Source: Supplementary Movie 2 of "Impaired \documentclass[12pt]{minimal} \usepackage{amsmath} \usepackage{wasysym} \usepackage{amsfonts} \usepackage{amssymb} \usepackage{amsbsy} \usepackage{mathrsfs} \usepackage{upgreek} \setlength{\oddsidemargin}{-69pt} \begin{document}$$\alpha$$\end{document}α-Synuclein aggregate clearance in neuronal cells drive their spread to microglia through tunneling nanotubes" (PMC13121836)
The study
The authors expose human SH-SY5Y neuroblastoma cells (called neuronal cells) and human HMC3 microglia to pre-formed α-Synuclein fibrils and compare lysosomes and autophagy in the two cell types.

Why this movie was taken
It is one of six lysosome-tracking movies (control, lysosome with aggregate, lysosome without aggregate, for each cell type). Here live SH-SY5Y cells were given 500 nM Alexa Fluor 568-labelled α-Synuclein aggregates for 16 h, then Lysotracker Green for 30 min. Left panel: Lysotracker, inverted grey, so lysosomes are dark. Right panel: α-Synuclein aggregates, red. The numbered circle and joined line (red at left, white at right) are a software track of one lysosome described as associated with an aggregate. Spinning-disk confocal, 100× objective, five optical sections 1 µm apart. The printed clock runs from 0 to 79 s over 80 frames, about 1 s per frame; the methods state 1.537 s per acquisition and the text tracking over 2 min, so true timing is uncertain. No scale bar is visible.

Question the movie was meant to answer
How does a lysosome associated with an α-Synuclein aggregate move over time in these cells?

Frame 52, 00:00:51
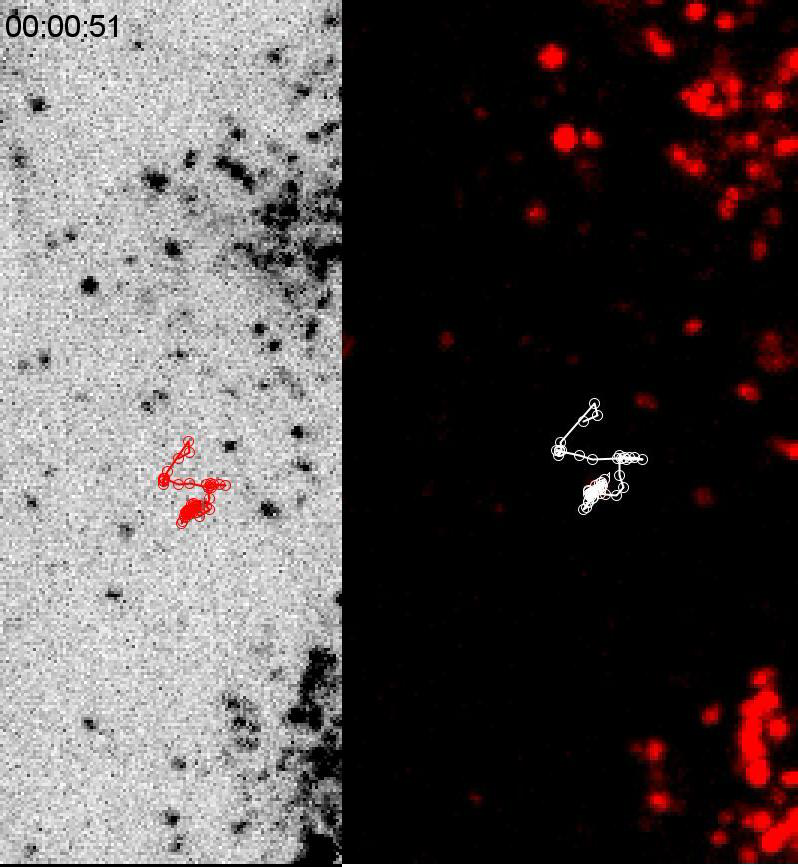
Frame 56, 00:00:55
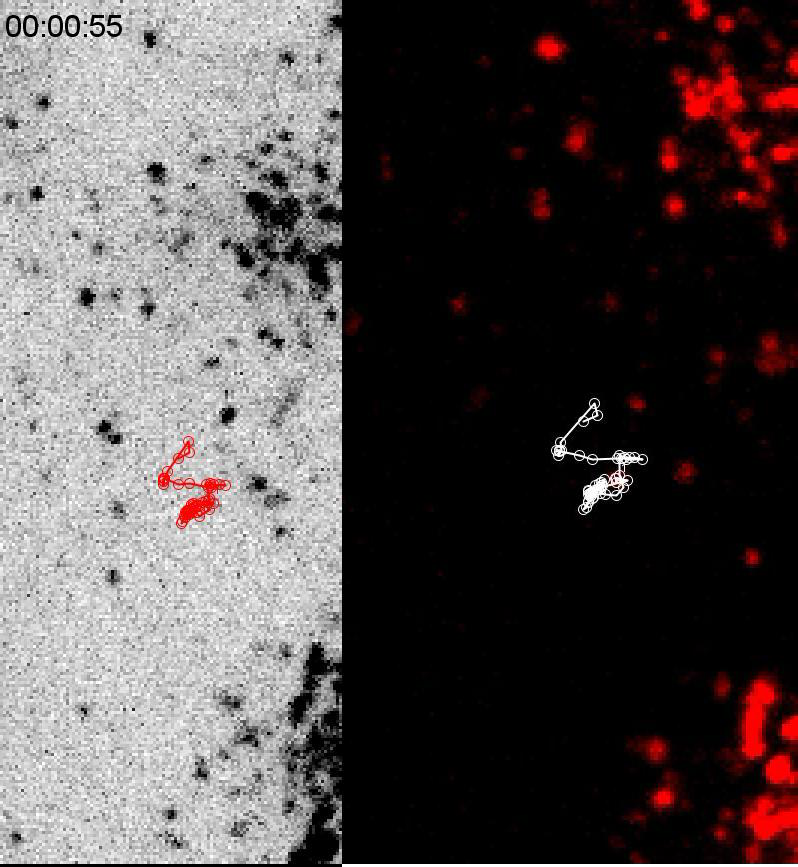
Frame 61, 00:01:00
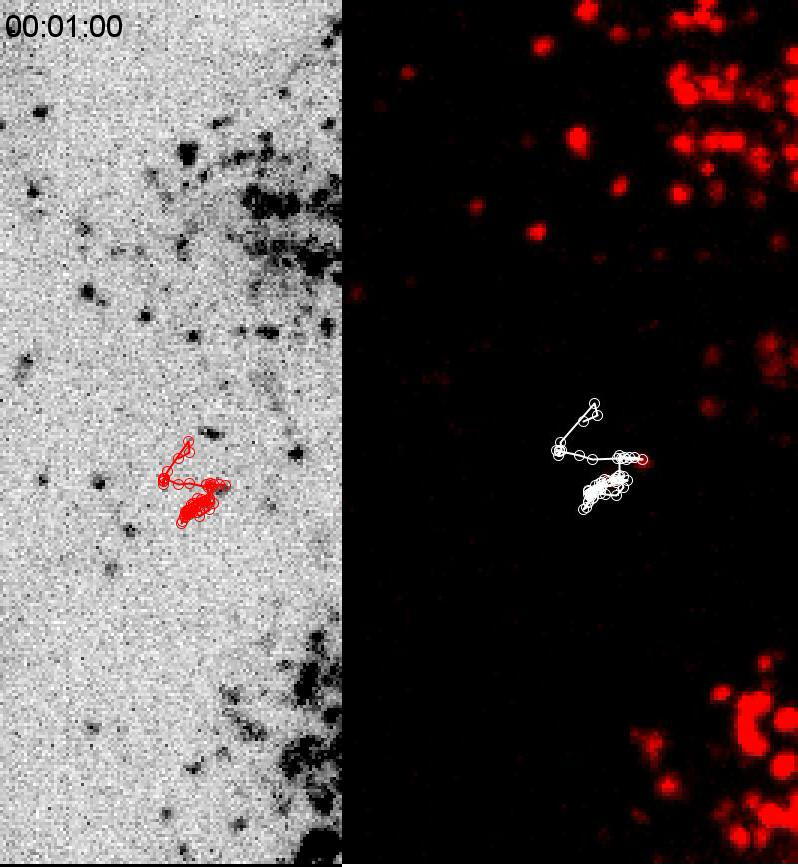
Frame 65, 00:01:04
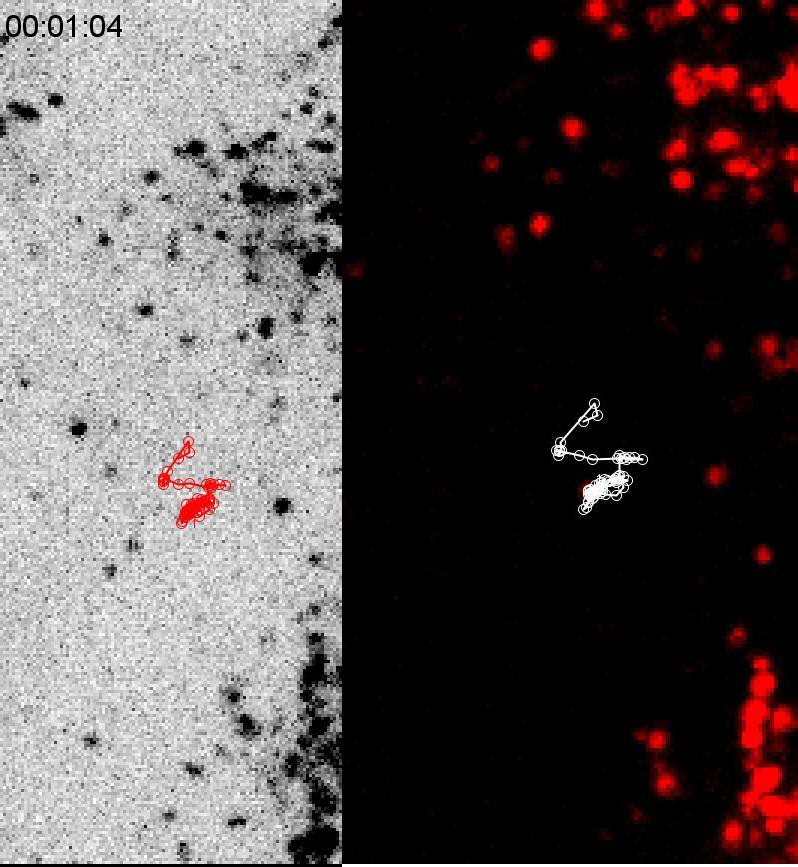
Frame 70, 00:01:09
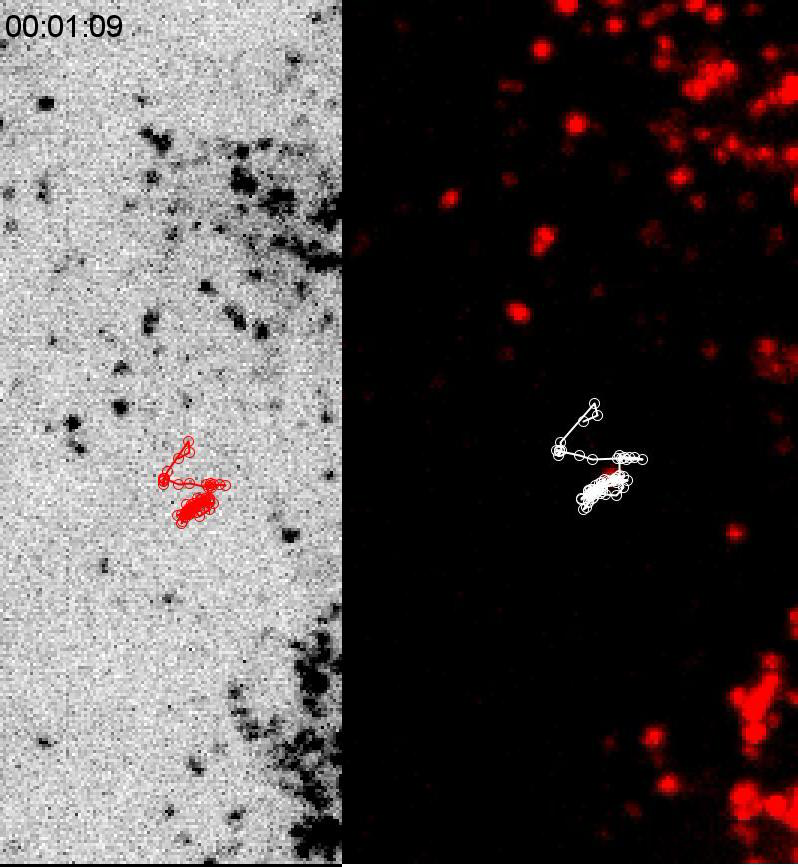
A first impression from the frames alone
Aggregate carriers cross the gap between two probable cells and turn back midway. Seen: an aggregate leaves the top of the lower crowd by about 53 s, crosses the gap in long straight steps and stops at the far end of the second path at 59-60 s with an acidic organelle beside it. It then runs back toward the lower crowd by 64 s. A slower acidic carrier with matched aggregate also heads for the lower crowd, then reverses near 70 s. If each crowd is one perinuclear region, these carriers patrol cytoplasm between two cell centres. Established: neuronal cells can pass α-Synuclein fibrils to neighbours inside lysosomes through tunnelling nanotubes. Inference: the gap could be a thin process, a contact zone or a bridge, with turn-back at a cell boundary. Carriers spread sideways across the gap, which favours ordinary flat cytoplasm over a narrow tube. No carrier is shown completing a transfer.

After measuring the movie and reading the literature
Synuclein-carrying lysosomes shuttle and turn back in a gap
One lysosome carrying swallowed alpha-synuclein, and probably a second, run through an empty zone between two organelle crowds and reverse, which looks like ordinary back-and-forth lysosome traffic; the movie does not show where a cell edge lies or that anything passes between cells.

What cannot be decided comes first: there is no membrane, nuclear, actin or microtubule label, so whether the two crowds belong to one cell or two, and whether anything turns back at a border, is untested and untestable here.

Lysosomes are pulled both outward and inward along microtubules and often switch direction. Two carriers were said to enter an empty zone between two crowds and turn back. One of the two is secure. The slower carrier descends through frames 63-69, turns at 70 and retreats. Its 14 consecutive detections with small steps exceed the longest chain in 1,000 shuffled movies, 11. A Lysotracker body sits beside it in 12 of 13 frames. The fast carrier is probable. Its spots fit a run up from the lower crowd at 54-60 and a straight run back at 63-66. But its steps are large, it merges with the tracked lysosome at 62, a directed-run test does not beat chance, its Lysotracker match is patchy, and it leaves at the image edge.

Two details were wrong. The fast carrier turns at the upper side of the gap, not midway. And in the deepest part carriers do not spread sideways: 80 frames of traffic fall into a few lanes beside a void. This removes the first reader's argument against a narrow passage without showing one. The void may be a nucleus, bare glass or a poorly populated part of the cell. Both carriers follow its margin, which a slanting cell edge could also explain.

The measurements do not favour a boundary. Reversals are common in this movie (44% of 1,637 moving pairs) and in the four other movies that could be measured (34-41%), including control microglia. The neuronal control was too noisy to count. The gap is not enriched: 10 of 29, against 527 of 1,224 in the upper zone. With 29 pairs a moderate effect could be missed, and tracking noise raises all these fractions.

The paper plots only track length and velocity for these movies and shows transfer in fixed co-cultures. Fig. S2 also shows that the movie's clock counts frames. Bidirectional lysosome movement is established, and the same group described it when studying fibril-loaded cells. Live nanotube transfer of alpha-synuclein in SH-SY5Y cells is rare over about a day, so capture within two minutes is improbable.

Conclusion: partly confirmed; ordinary bidirectional traffic, about 80% likely by inference. What is left as new is one visual example, without a new principle.

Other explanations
1. Turn-back at, or movement along, a border between two cells: about 12%. For: two bright crowds, abrupt loss of lysosome coverage near left y 500-540, lower diffuse background in the void (51.9) than above it (59.7), both carriers following the void's margin. Against: no membrane or nuclear label; no excess of reversals; A runs along the margin rather than into it; the void may be a nucleus or bare glass, and the background may only reflect distance from bright crowds.
2. Tunnelling nanotube or bridge: about 3%. For: deep-gap traffic is in lanes. Against: the right-hand lane is at least 35 px (about 12 source px) wide and cut by the image edge; no actin or membrane label; 0 completed transfers.
3. Linking artefact (separate question): about 25% that A is not one object, under 3% for B. For: a check shuffle result and the merge at frame 62. Against: an almost empty deep gap.
4. Drift, focus or repeated frames: unlikely. Frame differences are steady at 13.4-14.4 with no duplicate or splice. No drift measurement was made; the top edge of the lower crowd does creep up about 60 left px over the movie, far too slowly to make these runs.

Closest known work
Nearest: PMC8291706 (passages opened), same group, CAD cells: fibrils shift lysosomes to the periphery, lysosomes carry fibrils to neighbours, and lysosomes are stated to move bidirectionally between centre and periphery. Same: fibril-loaded lysosomes. Differs: positions and transfer, no turn-back. Left as new here: only a visual example of a loaded lysosome reversing, with no new principle.
PMC9452499 (passages opened): bidirectional lysosome transport by ARL8 effectors and motor tug-of-war; same behaviour, no aggregate.
PMC5322400 (passages opened): live SH-SY5Y; nanotube transfer of alpha-synuclein rare, one exchange per roughly 24 h recording in the few cells showing any.
PMC5193351 (opened by keyword): transfer between SH-SY5Y-derived cells; no passage on live motion found.
PMC10662051 (abstract only): vesicles with opposing motors reverse without regulators.
PMC5048354 (title from the reference list in a check: nanotubes spread fibrils by trafficking of lysosomes): not available.

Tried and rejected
Overlay of the panels at equal scale: weak registration (0.077-0.11) until the 1.33x enlargement was found. Diffuse Lysotracker background as a cell outline: differences of a few grey levels without a defined border. Excess of reversals in the gap: not found. Directed-run shuffle test for A: not significant. Slow-chain shuffle test: positive, so the method can detect a visible carrier. My earlier argument that different turning points exclude one shared border is withdrawn: both lie on one oblique line. Speeds in micrometres: no pixel size in the passages read. An earlier carrier in the right-hand lane (Lysotracker frames 10-17, (341,618) to (334,538)) may be the one that enters from the right at 24-25 and reaches the track by 36-37, but the link is lost at 18-23, so no full crossing is claimed.

